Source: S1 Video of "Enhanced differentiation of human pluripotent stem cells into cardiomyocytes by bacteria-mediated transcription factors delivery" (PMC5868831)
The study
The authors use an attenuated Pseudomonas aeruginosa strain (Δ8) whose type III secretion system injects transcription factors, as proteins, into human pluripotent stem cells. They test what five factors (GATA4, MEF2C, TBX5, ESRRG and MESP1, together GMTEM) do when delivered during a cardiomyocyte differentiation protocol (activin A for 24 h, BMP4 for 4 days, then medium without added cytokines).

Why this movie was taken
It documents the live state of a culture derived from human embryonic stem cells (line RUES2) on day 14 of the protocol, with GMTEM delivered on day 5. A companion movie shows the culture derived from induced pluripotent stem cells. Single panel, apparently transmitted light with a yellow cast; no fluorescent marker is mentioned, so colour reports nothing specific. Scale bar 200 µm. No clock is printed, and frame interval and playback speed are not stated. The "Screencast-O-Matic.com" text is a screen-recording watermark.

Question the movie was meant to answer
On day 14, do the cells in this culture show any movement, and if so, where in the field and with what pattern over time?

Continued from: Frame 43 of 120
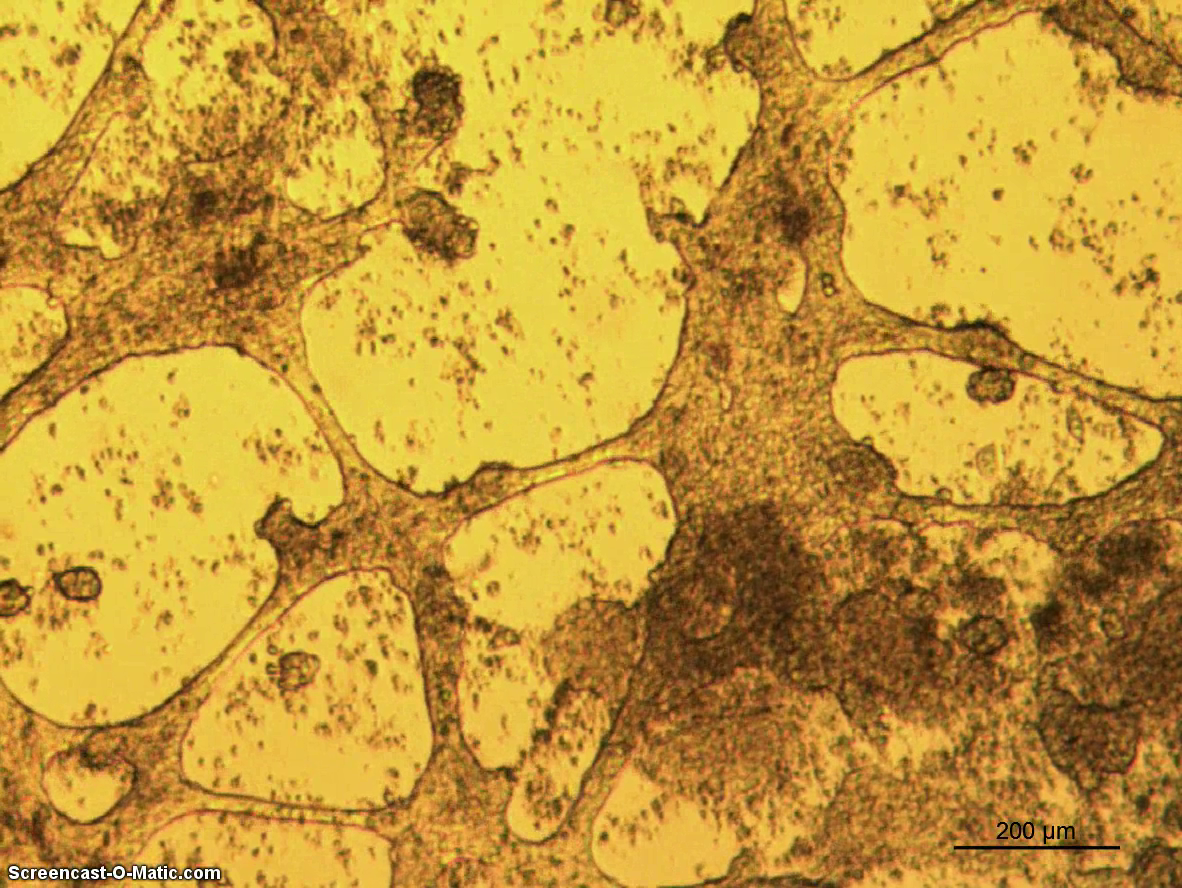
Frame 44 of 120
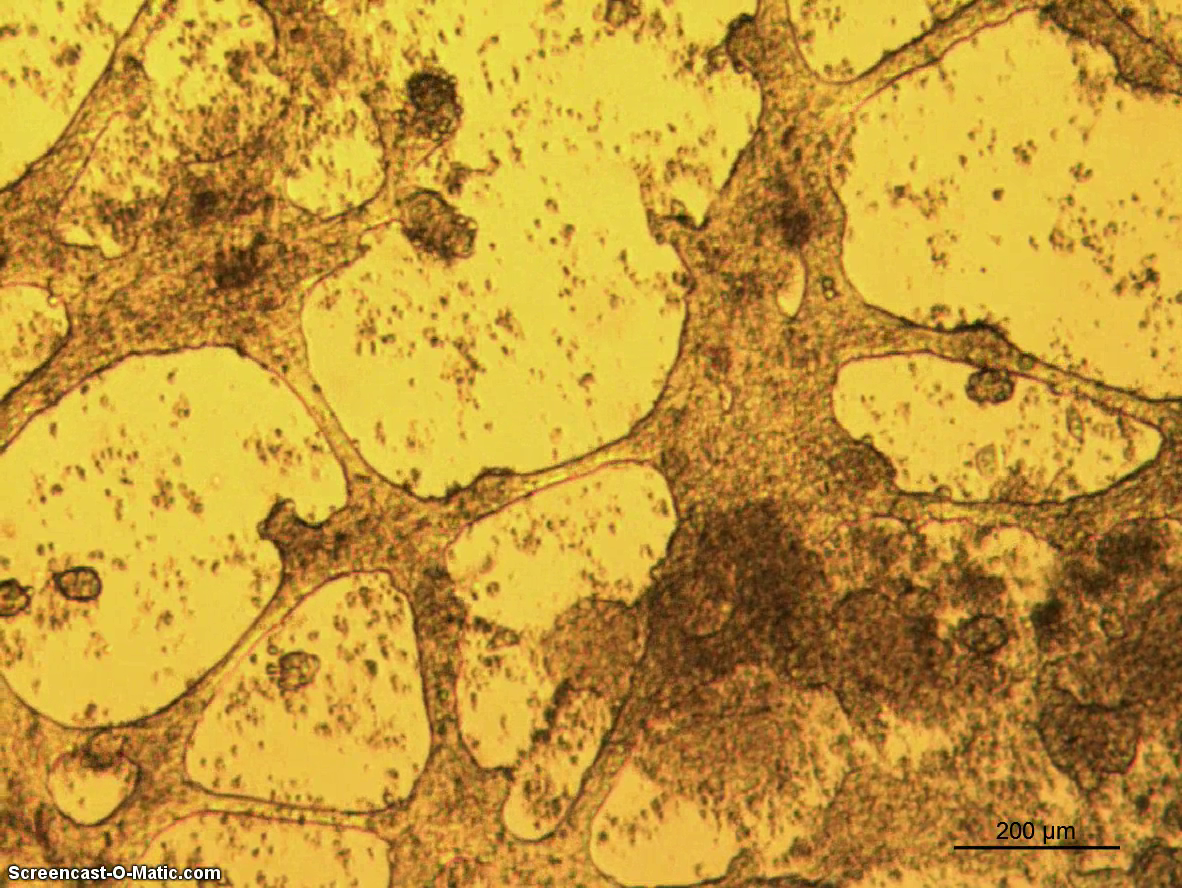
The second beat now releases, with the largest single-frame movement so far. At the lower left, the floor of the large opening drops by about 4–5 µm and the outer edge of the small rounded opening returns by about 8 µm or more. The dense region gives back about half of its displacement, and the lower end of the left cord returns to near rest.

The release is not simultaneous. The inner edge of the small opening and the triangle's left corner move about 4 µm farther from rest, as in the first beat, and the junction above the upper right border is still about 5–6 µm displaced. The cluster and debris inside the triangle stay put.

This sequence closely matches frame 19 of the first beat, so the tissue is returning to rest and has not started a new contraction. Staggered release could mean that calcium is cleared later in some cells. It could equally mean that tension passes through the cords as strong pullers let go, carrying compliant tissue with them for a moment.

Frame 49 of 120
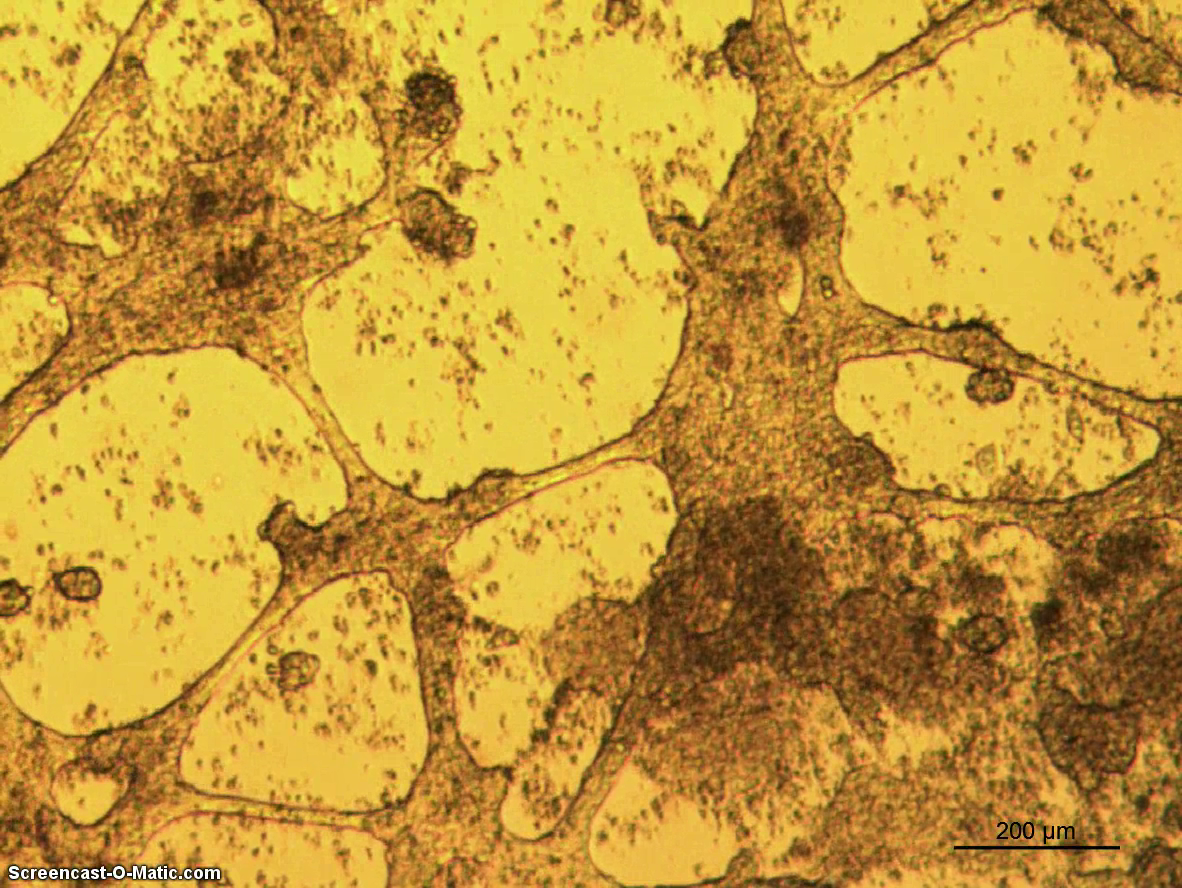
The tissue completes its second relaxation and settles at rest. Most recoil is over by frame 46, and by frame 49 the tracked cords are back within about 1 µm of their places before the beat. The small rounded opening narrows by roughly 10%, the floor of its large neighbour drops by about 5 µm and the triangle's left corner moves outward. The cord on the triangle's right swings left by about 3 µm, while loose clusters stay put.

The cord at the upper right of the large central opening returns by a few micrometres, and the displaced dense region also comes back fully. Movement dies away gradually, as expected when calcium is cleared and stretched titin, matrix and cords restore length against drag.

The held shape is a resting one, because it matches the shape before both beats. A sustained contraction would have left the network deformed. Activity took about 13 frames in each beat, followed by quiet, and both beats ran through the same sequence of regions.

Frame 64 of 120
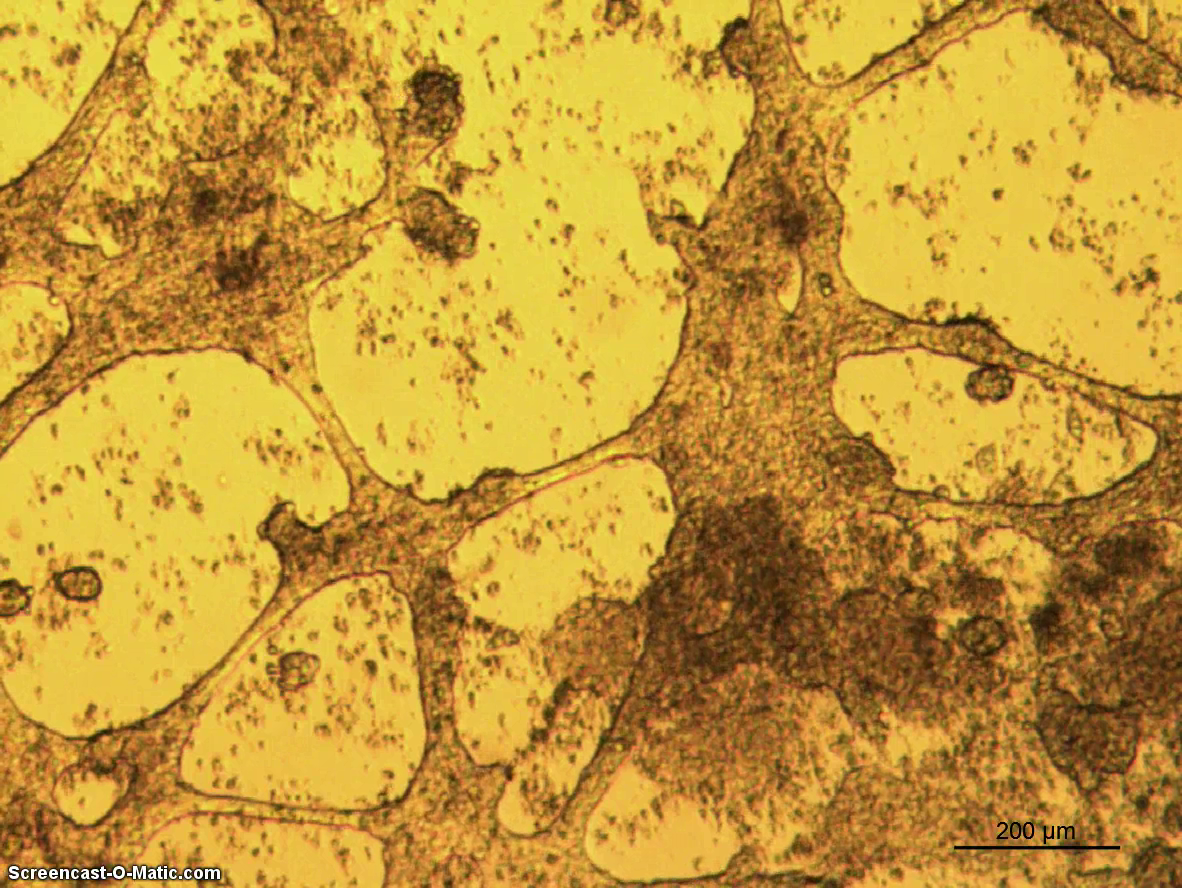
The tissue rests from frame 49 to about 58, then begins its third beat and builds its first phase by frame 64. A sudden change in image texture at frame 51 is recompression; the tissue does not move with it. The cord on the left of the large central opening swings inward by about 7–8 µm with its attached clusters. The elongated opening's margins part as its tip pulls in by about 3 µm, and the outer edge of the small lower-left opening shifts inward by about 2 µm. Loose cells stay put. The upper right border and the dense region have moved only about 1 µm so far.

The opening pattern is the same as in the two earlier beats, so there is no need for alternating contractile groups. This onset follows the second by about 26 frames, against about 24 before, a difference small enough to come from skipped or unevenly captured frames.

Regular re-excitation of the same cells fits one dominant pacemaker-like site, probably driven by HCN current and calcium cycling. Its location remains unseen.

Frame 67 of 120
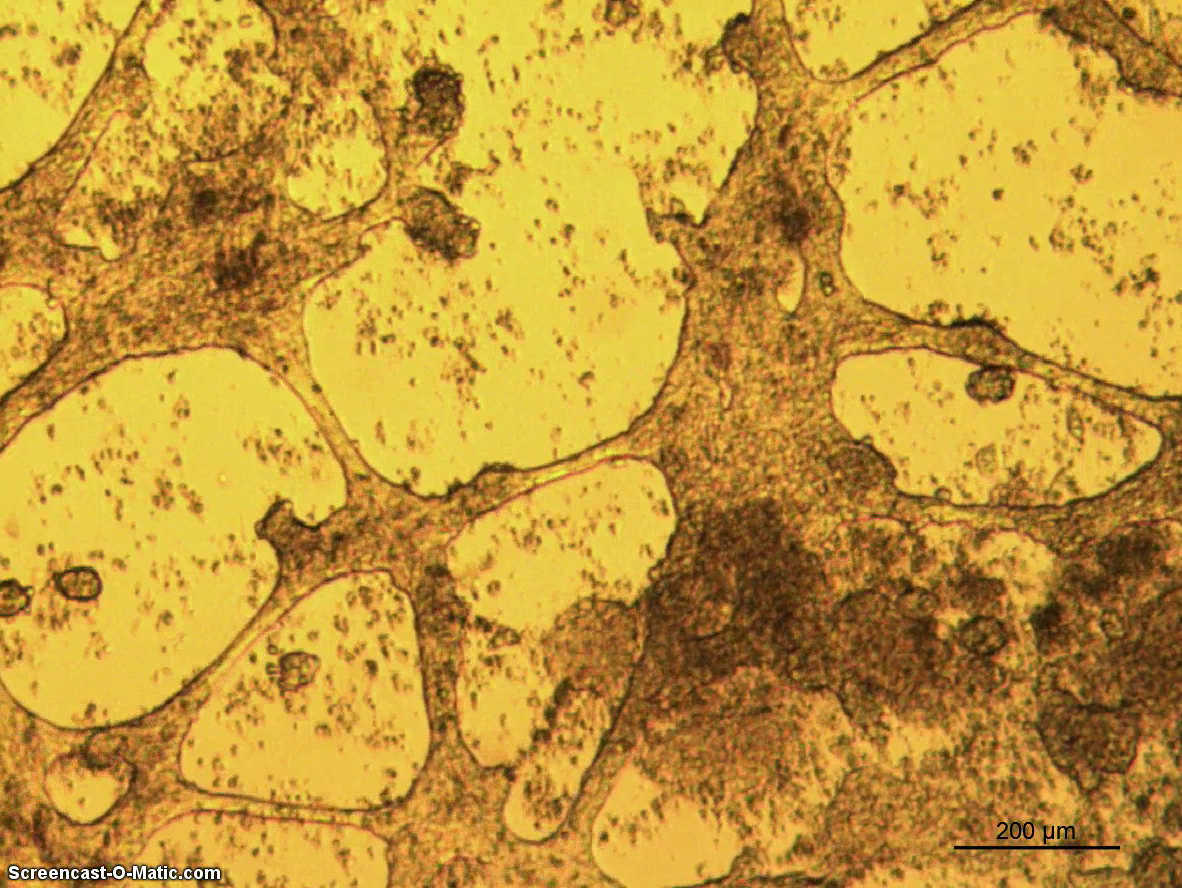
The third beat now enters its second phase. The cord left of the large central opening swings back outward by about 5–7 µm and the elongated opening's tip extends again, but this opening's upper margin is still almost fully displaced.

Elsewhere the deformation grows. The dense region is drawn about 4 µm toward the lower part of the field and the upper right border moves up by about 4 µm. At the lower left the floor of the large opening rises by about 7–8 µm, and the small rounded opening widens by about 15% as its outer edge moves by roughly 10 µm. The lower end of the cord to the right of the triangle moves about 4 µm away from it. Loose clusters stay put, so this is movement of the network rather than drift.

The same order has now appeared in all three beats. Simple unloading does not explain why tissue that was near rest is pulled away from rest while the left cord yields. Later local shortening or a shift in the balance between competing cells fits better.

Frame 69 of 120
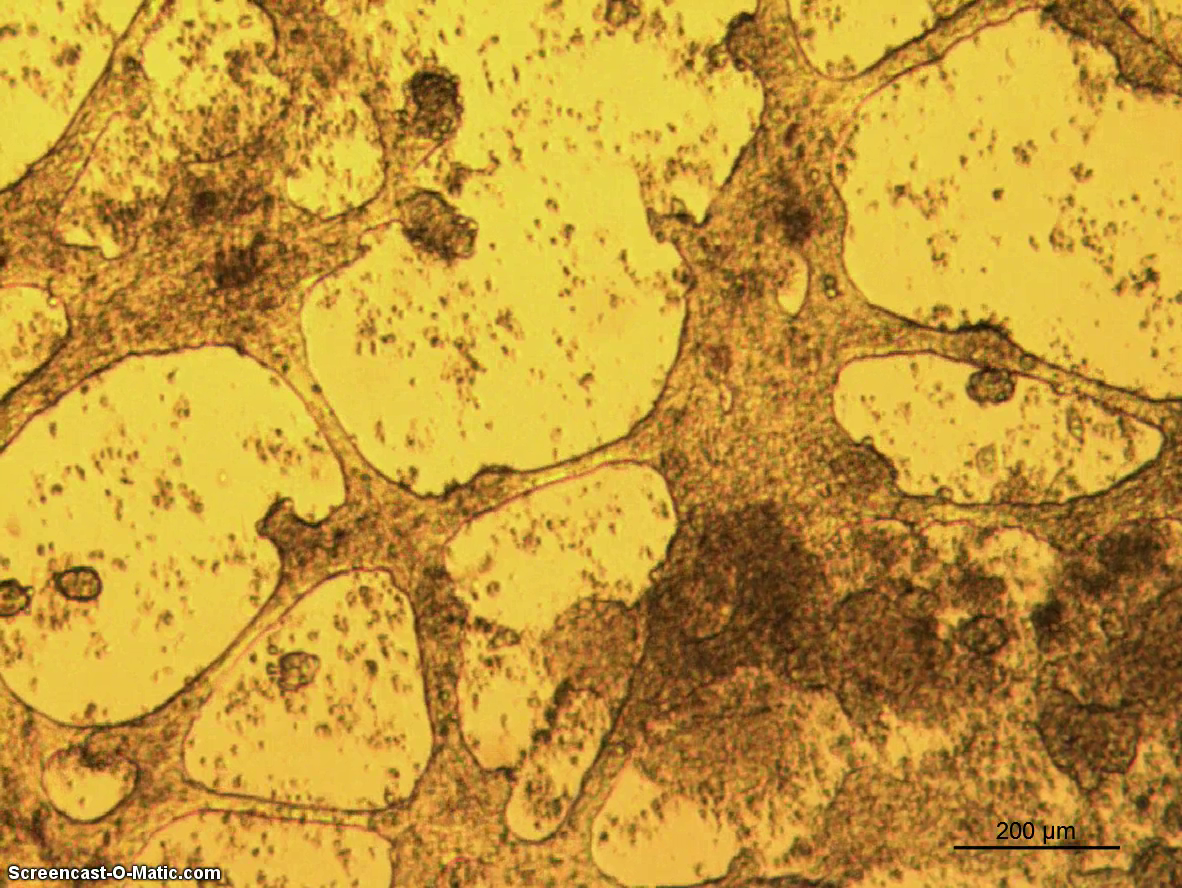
The third beat peaks at frames 68–69. The junction above the upper right border swings away from the large central opening by about 7 µm, and the cord above the elongated opening drops by roughly 5 µm. The rounded cluster beneath it follows by about 2 µm, so it is partly coupled to the cord. At the lower left, the floor of the large opening reaches about 10–11 µm above rest and the triangle's left corner shifts inward by about 4–5 µm.

The dense region is held about 6 µm from rest, and the column between it and the upper right junction is stretched by about 3%. These distant ends move apart while the tissue between them lengthens, so the ends are pulled from outside the column, probably by shortening cells in the dense mass on one side and cells beyond the upper right on the other.

Tissue near the upper right and lower left moves last, as in the earlier beats. Slow excitation through poorly coupled cells could explain this, and so could a mechanical tug-of-war after nearly simultaneous excitation.

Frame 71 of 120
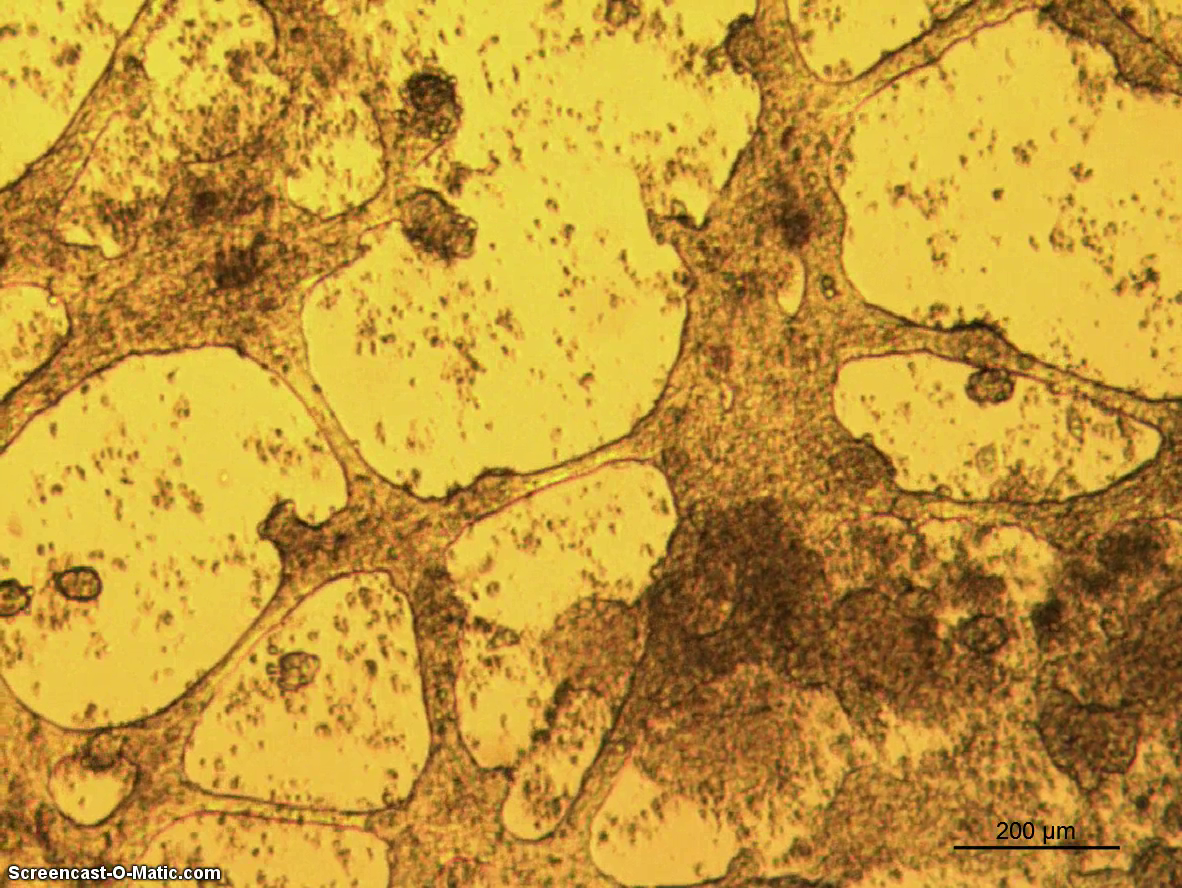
The third beat relaxes. At the lower left the outer edge of the small rounded opening returns by about 8–10 µm and the floor of its large neighbour drops by about 5–6 µm. The dense region gives back about 4 µm, so its compaction is released too. The cord right of the triangular opening swings left by about 3 µm and the junction at the upper right moves back toward the large central opening by about 4 µm. Loose clusters stay put.

The triangle's left corner and the inner edge of the small opening lag behind, still about 5 µm from rest at frame 71, a delay also seen in the first two beats. The border left of the large central opening barely moves because it has already come back.

Each movement reverses the previous displacement toward the known resting shape, so no new contraction is needed to explain it. Falling calcium and elastic recoil of titin, matrix and cords are the probable cause; the staggered timing could reflect unequal calcium clearance or unequal stiffness.

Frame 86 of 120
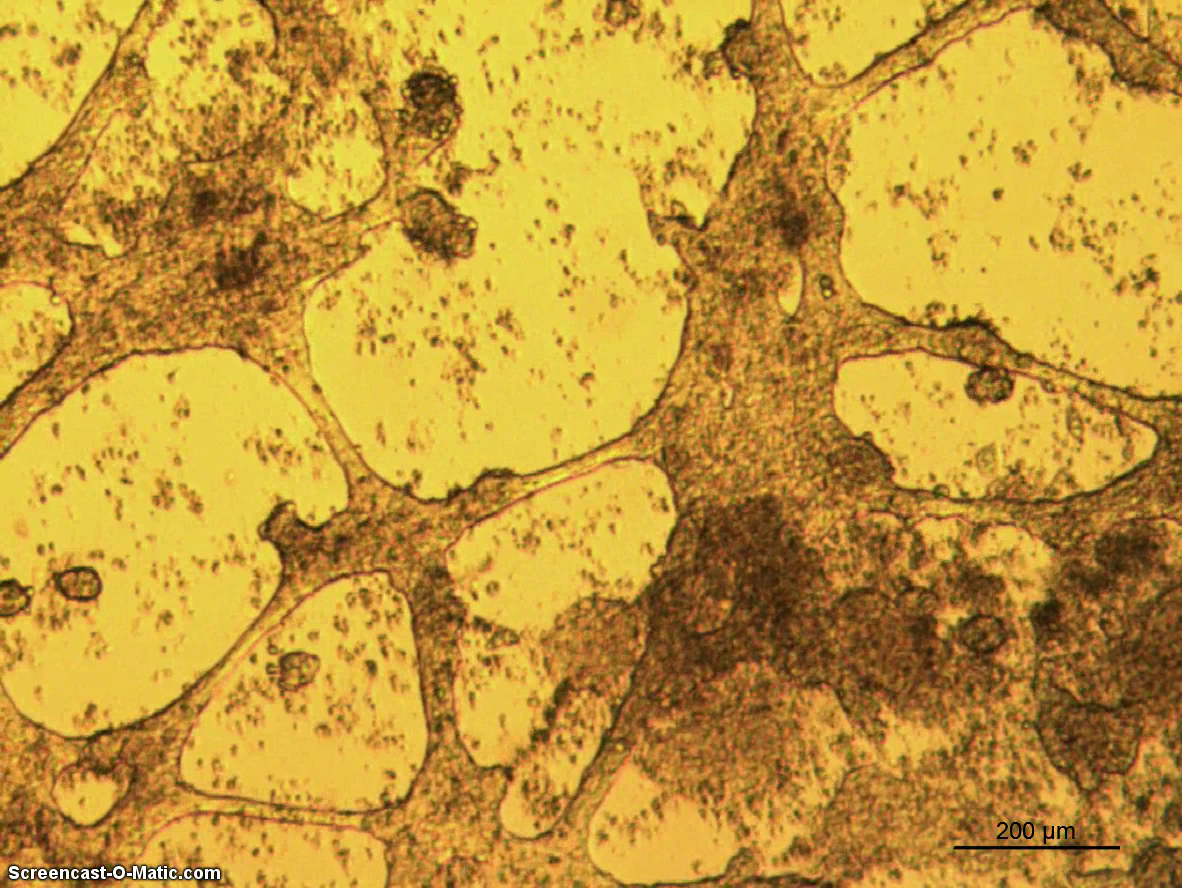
The tissue finishes its third relaxation, rests, and starts a fourth beat at the end of this interval. The last lower-left recoil, about 5 µm at the floor of the large opening, is over by frame 76, and the small rounded opening has narrowed to its resting size. Every tracked part then stays within 1 µm of rest until about frame 84.

The new beat begins around frames 85–86. The elongated opening's tip pulls in by nearly 3 µm and the left border of the large central opening moves inward by about 2 µm, while the lower left and dense region have hardly moved. Loose cells stay put.

The resting shape is the same as before each earlier beat, so the cells lengthen fully between contractions and show no lasting contracture. Onsets now fall near frames 10, 34–35, 60–61 and 85–86, with gaps of about 24–26 frames. That is a regular rhythm within the limits of the recording and supports one dominant pacemaker-like site, probably within or just outside this field.

